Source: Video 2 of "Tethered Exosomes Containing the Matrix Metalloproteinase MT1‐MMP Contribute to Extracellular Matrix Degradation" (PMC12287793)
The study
The authors use MDA-MB-231 human triple-negative breast cancer cells to study how the membrane protease MT1-MMP is trafficked through endosomes and onto extracellular vesicles, and whether tetherin (gene Bst-2), a membrane protein known to hold vesicles and viruses at cell surfaces, matters for this.

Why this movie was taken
It compares live cells with and without tetherin. Three panels, labelled in the frames: WT (left), +Cas9, the Cas9-expressing parental control (middle), and Bst-2 KO, tetherin knockout (right). All cells are transfected with CD63-pHluorin, a marker of multivesicular endosomes and exosomes fused to a pH-sensitive fluorescent protein that is dim in acidic compartments and bright at neutral pH. Shown in greyscale. TIRF microscopy images only the region near the coverslip. The authors score a sudden local rise in fluorescence as fusion of an endosome with the plasma membrane. Cells are in culture medium at 37°C. Printed clock 00:00:00 to 00:02:29 (about 2.5 min; 499 frames, so about 0.3 s apart). Scale bar 10 µm.

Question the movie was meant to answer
Do the number of CD63-pHluorin fusion events, or how long each signal lasts, differ between the three cell lines?

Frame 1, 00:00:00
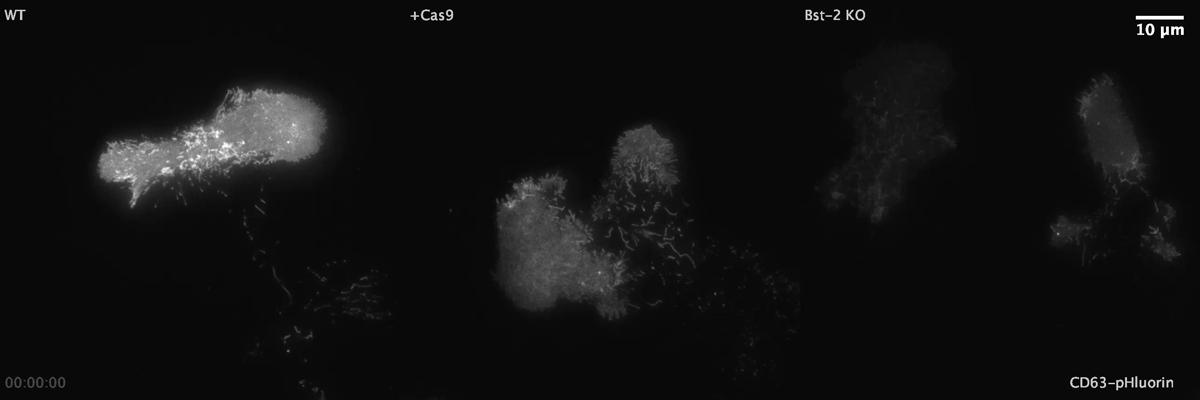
These breast cancer cells carry CD63 in the membranes of multivesicular endosomes, on both the outer membrane and the small vesicles packed inside. The pHluorin reports the lumen, so it is quenched while the endosome is acidic. When an endosome fuses with the plasma membrane, its lumen opens to the neutral medium and the signal should jump within about a frame. The signal then fades as CD63 spreads through the membrane, released exosomes drift off, or CD63 is retrieved. Exosomes that stay attached should prolong it. Tetherin has a membrane anchor at each end and can bridge two membranes, so its loss might shorten the signal; an effect on fusion number would suggest a role before release.

At time zero, all three lines already have CD63 exposed at neutral pH, lighting the ventral membrane and the fine protrusions at cell edges. Thin, partly beaded strands beyond the cell bodies are probably retraction fibres or membrane left by migration. Compact bright puncta are already present in the WT broad end, in the +Cas9 lobe facing the neighbouring cell and in the small peripheral knockout lobe, but one frame cannot tell recent fusions from weakly acidified endosomes or folded membrane. The WT cell is brightest and one knockout cell is very dim, which may simply reflect uneven transfection or adhesion, so steady brightness does not measure secretion.

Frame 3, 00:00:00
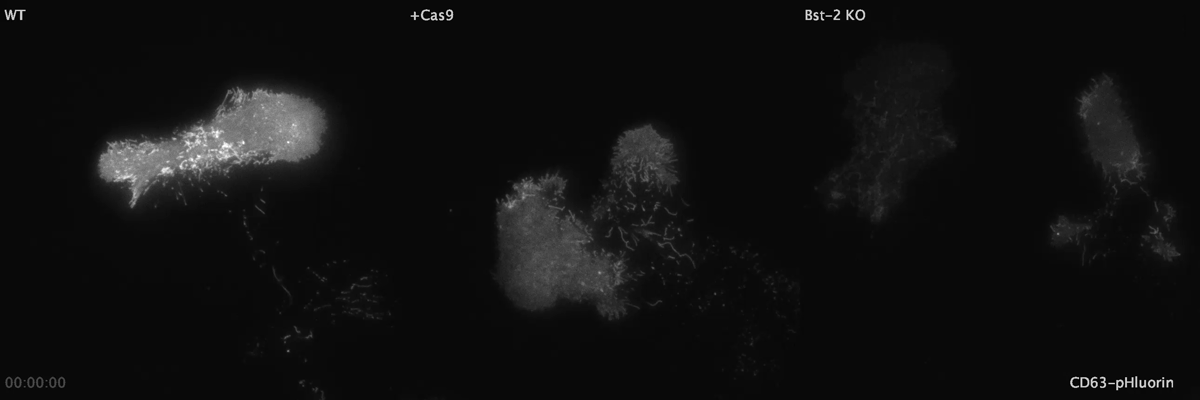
No endosome visibly fuses with the plasma membrane in any of the three lines over this interval of roughly half a second. No new punctum jumps in CD63-pHluorin signal above the flicker, which is unsurprising if each cell fuses endosomes only occasionally, so this says nothing yet about tetherin.

The puncta already present stay in place at about the same brightness, including those in the WT cell and the one near the fringed edge of the large +Cas9 cell. They are therefore not very brief flashes. CD63 freely diffusing from a fresh fusion site would probably have begun to spread and dim by now, so these spots more likely hold confined CD63: attached exosomes, a membrane cluster, or a docked endosome that is only weakly acidic. Their start was not recorded, so their lifetimes cannot be scored. The edge protrusions and the strands outside the cells also hold still, giving a stable baseline for spotting a real fusion.

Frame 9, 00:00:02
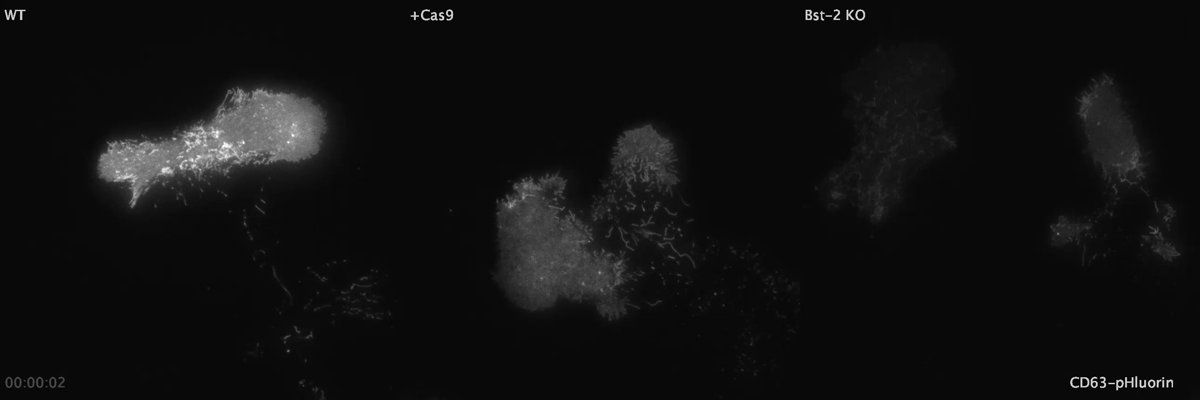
One multivesicular endosome has very probably fused with the plasma membrane in the broad end of the WT cell. A compact CD63-pHluorin punctum brightens there within about a frame near clock 00:00:01, beside spots that were already present, and is still bright at 00:00:02. A jump this fast fits opening of an acidic lumen to neutral medium; drifting of a weakly acidified endosome into the TIRF zone would usually be slower.

The signal stays compact for the rest of the interval, with no obvious spreading halo. Much of the CD63 is therefore probably still confined at the site, perhaps on exosomes that have not dispersed, though a second or less is too short to show tethering or give a lifetime.

The +Cas9 cell fuses a smaller compartment at about the same moment: a compact spot flashes in its main body and loses half its signal in about a second. The older WT puncta, edge protrusions and trailing strands barely change, and the knockout cells show no jump, but single events cannot separate the lines.

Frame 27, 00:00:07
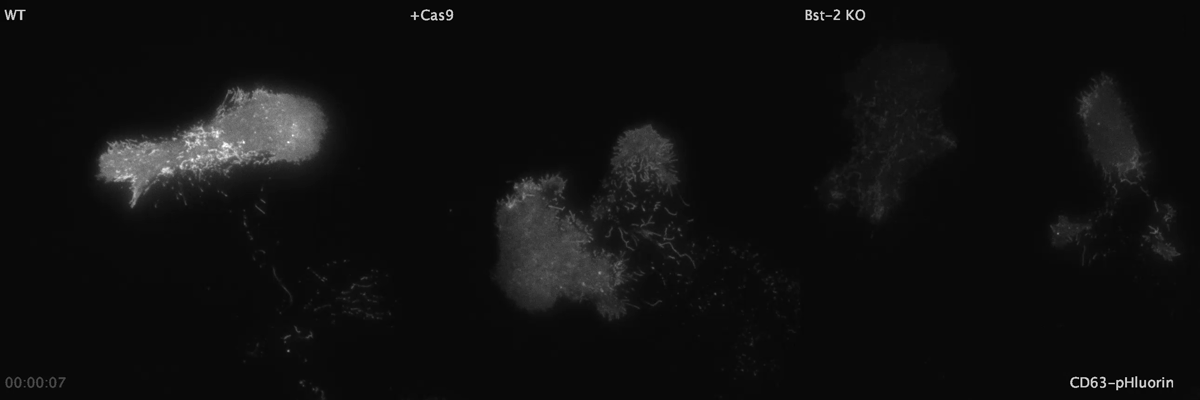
The probable WT fusion site is losing CD63 while keeping a compact remainder. The spot that jumped in the broad end drops by roughly half within about four seconds and then declines more slowly, still standing out at 00:00:07 with no clear halo. The fast part is probably CD63 escaping from the endosome's outer membrane, or the first exosomes drifting off; the slow part fits CD63 held on exosomes still attached or in a fusion pocket that has not flattened. Reacidification of a transiently opened endosome could also contribute. The persistence is compatible with tethering, but cannot identify tetherin as the tether.

The +Cas9 cell fuses another small compartment near its lower margin, beside the lobe, at 00:00:07: a compact spot appears within a frame and has lost half its signal in about a second. Its brief signal suggests little CD63 is held there. The knockout cells show nothing beyond flicker. The edge protrusions and trailing strands also hold their positions, so cell movement is not confusing the readout.

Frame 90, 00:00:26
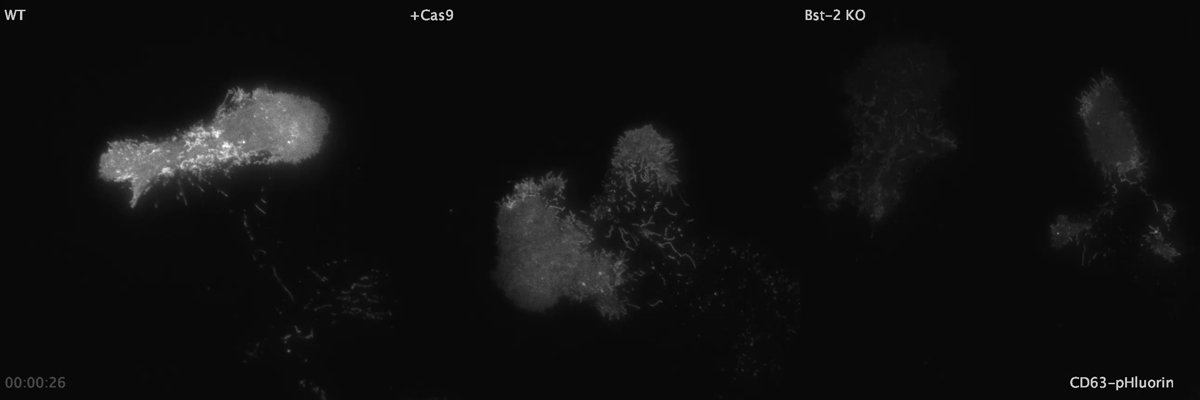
All three lines now fuse CD63-carrying compartments with the plasma membrane. The WT broad end gives sharp one-frame jumps at about 00:00:08 and 00:00:19, the +Cas9 main body at about 00:00:09 and 00:00:22, and the small knockout lobe at about 00:00:13. Each spot is compact and loses half its CD63-pHluorin signal in about one to one and a half seconds, with a faint remainder for several seconds more. Such rapid loss fits CD63 spreading through the plasma membrane or exosomes escaping, so tetherin is not needed for fusion itself.

The first WT fusion site keeps losing CD63, to roughly a quarter of its initial rise by 00:00:26, through leakage into the membrane, retrieval or exosomes detaching a few at a time. A neighbouring compact spot, present from the start, stays bright, so some CD63 is held in place. The WT image also softens slightly as focus drifts, which exaggerates the thinning of the finer puncta.

The outer margin of the broad end moves forward slightly, probably by slow lamellar spreading, while the trailing strands stay anchored.

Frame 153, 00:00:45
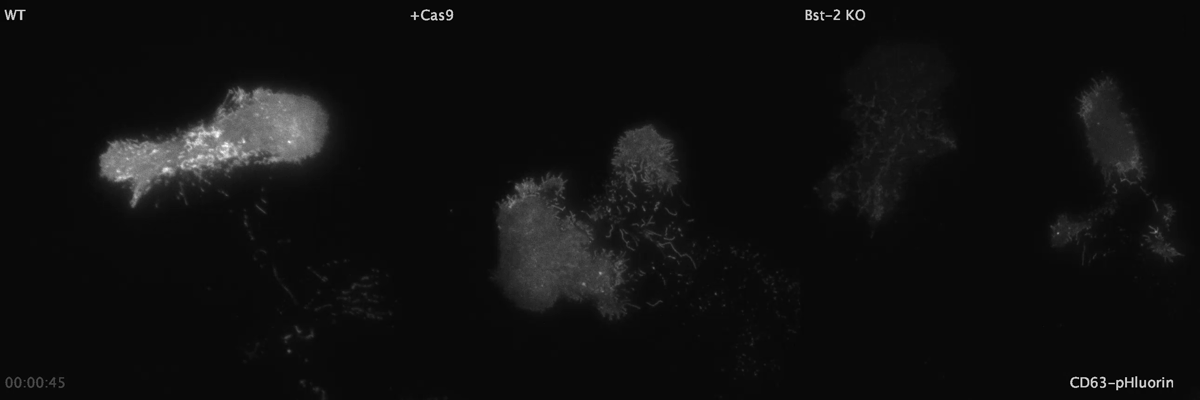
The large +Cas9 cell is now fusing endosomes repeatedly across its main body. At least seven compact CD63-pHluorin spots flash between about 00:00:29 and 00:00:43, most rising within a frame and losing half their signal in one to two seconds. In the clearest ones a faint halo widens to about a micron as the spot fades, the signature of CD63 spreading through the plasma membrane after fusion. The bright puncta in that cell's lobe behave differently: they were there from the start and only brighten gradually, so they are not new fusions. Attached exosomes, a stable membrane cluster or a neutral endosome near the membrane could each hold CD63 there.

The WT broad end gives small jumps at about 00:00:30 and 00:00:39, each mostly gone within seconds, while an older compact spot stays in place throughout.

The knockout cells fuse too. At about 00:00:40 a spot flashes and disperses near the lower end of the elongated cell, and an existing punctum in the small lobe brightens abruptly, perhaps a second delivery at the same site. Fusion therefore continues without tetherin; the worm-like WT waist structures simply persist.

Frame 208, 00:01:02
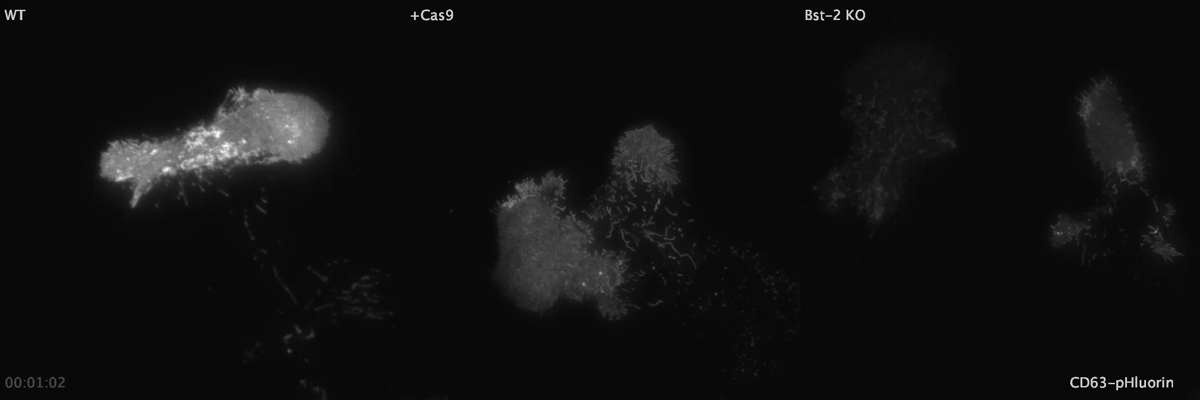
The WT cell has now fused a multivesicular endosome with its plasma membrane, its largest event so far. A bright CD63-pHluorin punctum appears within a frame or two in the broad end at 00:00:47, where the membrane was even before, and the authors circle it. Its sudden onset fits an acidic lumen opening to neutral medium.

The signal falls to about half in six seconds and then holds, so a compact spot is still clear at 00:01:02, after the circle has gone. The early loss is probably CD63 escaping into the plasma membrane or a few exosomes drifting off; the remainder may be exosomes still held there, though this marker cannot exclude a partly open endosome.

The knockout lobe also fuses several compartments, at about 00:00:46, 00:00:48 and 00:00:58, and the elongated cell one at 00:00:49. The 00:00:48 event appears beside the older lobe punctum, drops quickly, then leaves a compact remainder that lasts to the end of the interval. CD63 can therefore linger without tetherin. The +Cas9 cell adds small flashes, one near its lobe at 00:00:50 that fades slowly, while its older lobe puncta persist.

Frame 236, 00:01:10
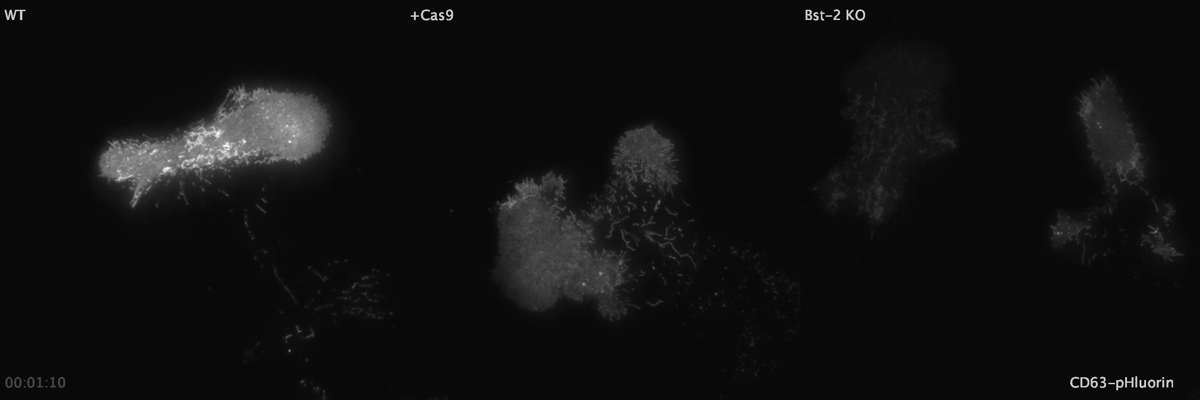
The elongated knockout cell has fused an endosome with its plasma membrane. A compact CD63-pHluorin punctum jumps within a frame in the cell body at 00:01:06, beside a faint spot that was already there, and has lost half its signal in about two and a half seconds, leaving a weaker spot at 00:01:10. The sudden rise fits an acidic lumen opening, and a faint halo around the fading spot fits CD63 spreading through the membrane. Tetherin is thus not essential for fusion; one event cannot show whether the signal is shorter without it.

The +Cas9 cell gives a few small flashes in its main body, the clearest at about 00:01:08, each half gone in about a second. Its lobe puncta remain.

In the WT cell, the circled fusion site still holds a compact spot beside the older one, so part of the delivered CD63 stays confined more than 20 seconds after fusion. Its membrane folds and edge protrusions abruptly look finer at about 00:01:09, a focus shift rather than CD63 loss.

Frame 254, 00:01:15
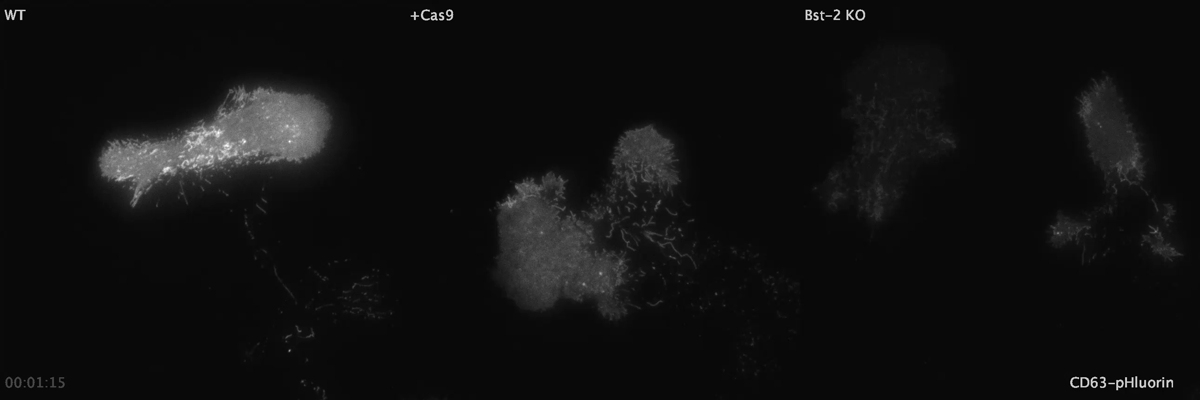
The +Cas9 cell fuses a small CD63-carrying compartment just before 00:01:15: a compact spot jumps within a frame in the otherwise even main body and has begun to fade at once. A weaker flash precedes it in the same body at about 00:01:12. The WT and knockout cells show no equally clear jump in these five seconds.

In the WT broad end, the circled fusion site and the older spot beside it both stay in place with only small flicker and no spreading halo. Free CD63 would probably have dispersed by now, so it is more likely held on attached exosomes or in a stable membrane cluster, though a neutral endosome parked at the membrane would look the same. The +Cas9 lobe puncta, present since the start, also persist.

In the elongated knockout cell, the site that fused at 00:01:06 still shows a faint compact spot, roughly a third of its first brightness. Some CD63 therefore lingers for nine seconds without tetherin.

The WT folds and edge protrusions hold their shape, so a change in cell attachment does not explain the quiet there.

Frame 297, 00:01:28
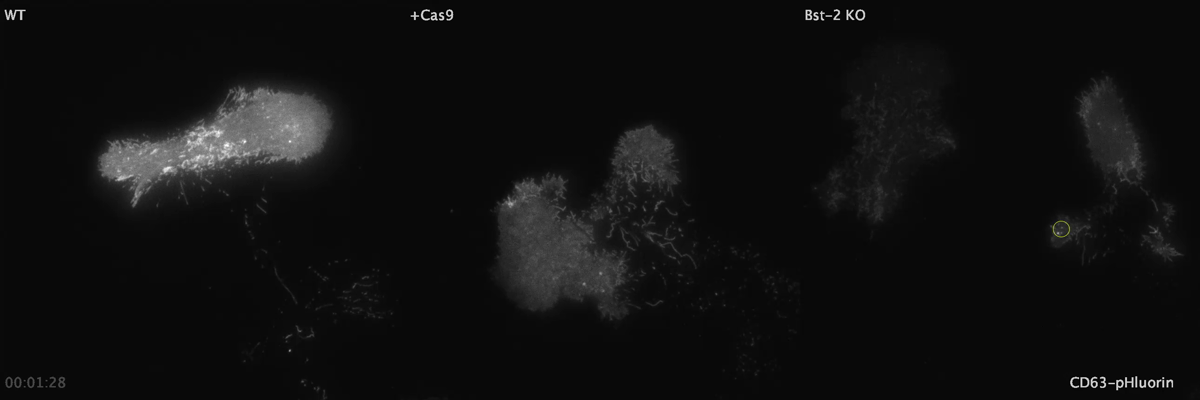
The tetherin-knockout line now fuses several multivesicular endosomes in quick succession. In the small peripheral lobe below the elongated cell, a compact CD63-pHluorin spot jumps inside the authors' circle at 00:01:18, and a larger one follows at 00:01:20 on the persistent punctum just beside it. The circled signal loses half its brightness in about two seconds and roughly three quarters within five, leaving a faint compact remainder; the larger neighbour fades over about ten seconds. The elongated cell's body flares at 00:01:22, with a halo widening as the spot weakens, and its edge gives a smaller flash near 00:01:24. The very dim cell shows a faint flash as well. Such loss fits CD63 spreading through the membrane or exosomes escaping, while the remainders show that some CD63 stays behind without tetherin.

The +Cas9 main-body spot that flashed just before this interval fades within seconds, while its lobe puncta persist. A bright patch at that cell's fringed edge strengthens by 00:01:28, probably membrane folding or closer coverslip contact. Both compact WT spots remain, the circled one slowly dimming. These few events cannot establish a shorter knockout signal.

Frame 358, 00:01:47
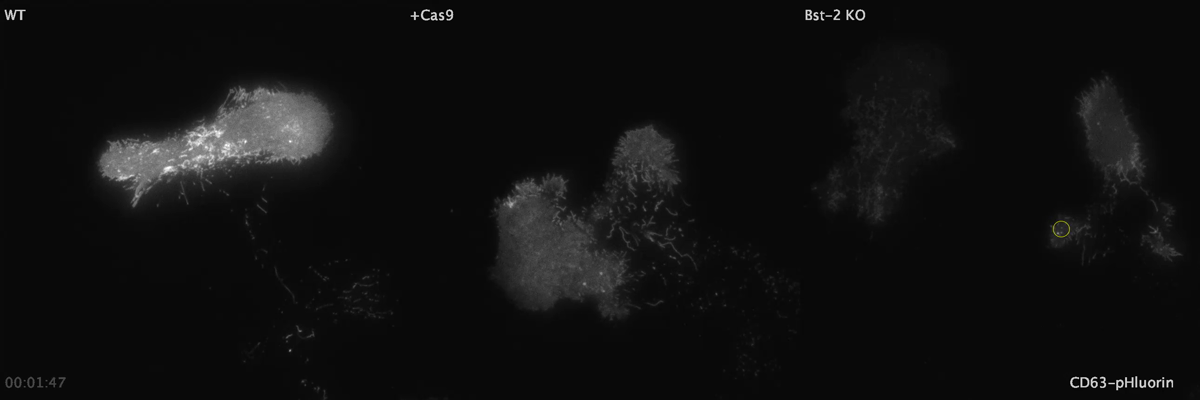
The +Cas9 cell gives its brightest fusion so far at about 00:01:35. A CD63-pHluorin spot jumps within a frame or two in the even main body, loses half its signal in about a second and is almost gone within three. So little stays behind that most of its CD63 probably spread into the plasma membrane or left with escaping exosomes, and tetherin's presence did not hold it. A smaller flash follows in the same cell at about 00:01:40.

The very dim knockout cell also fuses an endosome, at about 00:01:34, in its thin outer region: a compact spot appears where nothing was visible, halves in about a second and a half and leaves a faint remainder. In the knockout lobe, the persistent punctum brightens briefly at about 00:01:39. The authors' circle stays on, but the signal at its centre is only a faint remainder, about an eighth of the original peak by 00:01:47, so the circle outlasts most of the signal.

The WT broad end keeps its sharpest spot in place, while the circled fusion site beside it dims further. The +Cas9 lobe puncta and the fringed-edge patch persist.

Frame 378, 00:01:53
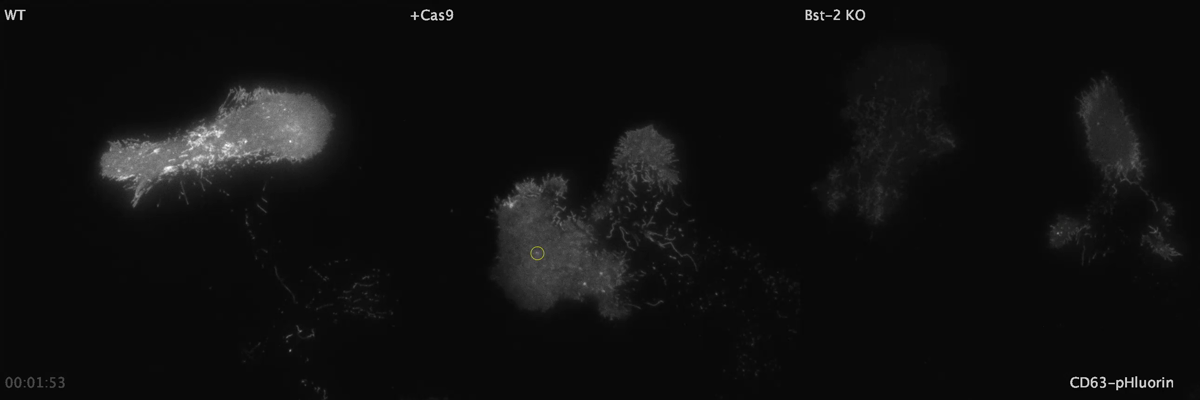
The +Cas9 cell has fused a multivesicular endosome with its plasma membrane, in the otherwise even main body. A compact CD63-pHluorin spot jumps within a frame at 00:01:49, inside the authors' circle, loses half its signal in less than a second and then holds a weaker level to 00:01:53. The sharp loss suggests that most CD63 spread quickly or was released, with a small part kept back.

The WT broad end fuses a smaller compartment at about 00:01:51: a compact spot appears within a frame, away from the older puncta, and is half gone in about two and a half seconds. Its persistent sharp spot only flickers, so confinement there continues.

In the knockout, the circle ends at about 00:01:48, some 30 seconds after it appeared, but most of the signal had gone within the first five seconds. The circle therefore does not measure duration. A faint spot is still there afterwards, beside the two lasting lobe puncta, so a minor part of the delivered CD63 does linger without tetherin. The lobe itself keeps the same overall brightness, so its contact with the coverslip has not changed.

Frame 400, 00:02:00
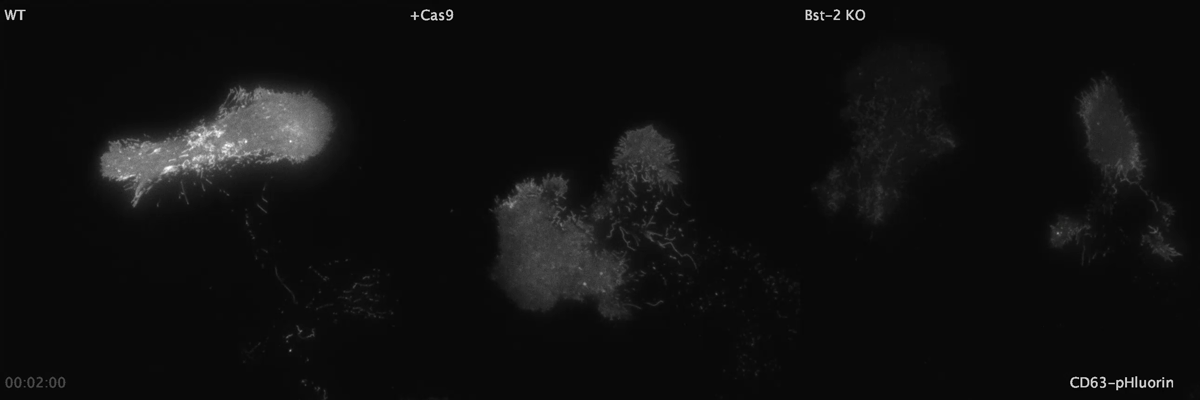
The control cell has lost most of the CD63 signal at its circled fusion site. The authors' circle in the +Cas9 main body stays on to about 00:01:59 and is gone by 00:02:00, when the CD63-pHluorin spot has sunk close to its surroundings. Most of it had gone in the first second, so the roughly ten seconds describe only a weak remainder. CD63 spreading, exosome release or reacidification could each have ended it.

New fusions come from both lines. At 00:01:54 a bright spot jumps in the +Cas9 main body nearer the fringed edge and halves in about a second, leaving a faint trace. At almost the same moment the very dim knockout cell fuses an endosome in its thin outer region; that signal halves in about two seconds and fades over several more. The knockout lobe adds a small flash at about 00:01:57. These brief signals show no simple rule that losing tetherin shortens them.

The patch at the +Cas9 fringed edge fades while the lobe puncta remain. In WT, the sharp spot stays fixed with no halo, and the knockout lobe keeps its compact puncta too.

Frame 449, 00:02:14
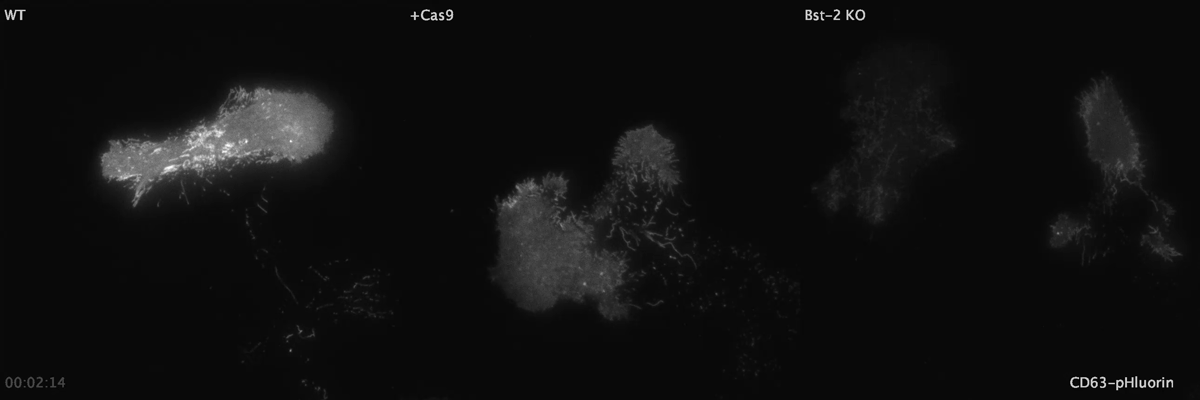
The +Cas9 cell fuses about four small CD63-carrying compartments in its main body in these 14 seconds, near 00:02:05, 00:02:08, 00:02:10 and 00:02:12. Each CD63-pHluorin spot jumps within a frame or two and loses half its signal in about one to two seconds, so most CD63 spreads or leaves quickly even with tetherin present. The WT broad end gives one small flash at the very start, about 00:02:00, that is half gone within a second.

In the knockout lobe, the persistent compact spot brightens at about 00:02:08 and settles back over several seconds. Another small endosome may have fused at the same site, although a brief approach toward the coverslip cannot be excluded for so modest a rise.

The sharp WT spot stays compact, so its CD63 is not mixing freely with the surrounding membrane; attached exosomes or a stable membrane cluster still fit. The +Cas9 lobe puncta persist alongside the brief flashes, so one cell shows both behaviours. The patch at that cell's fringed edge keeps about the same brightness, and the trailing strands stay anchored.

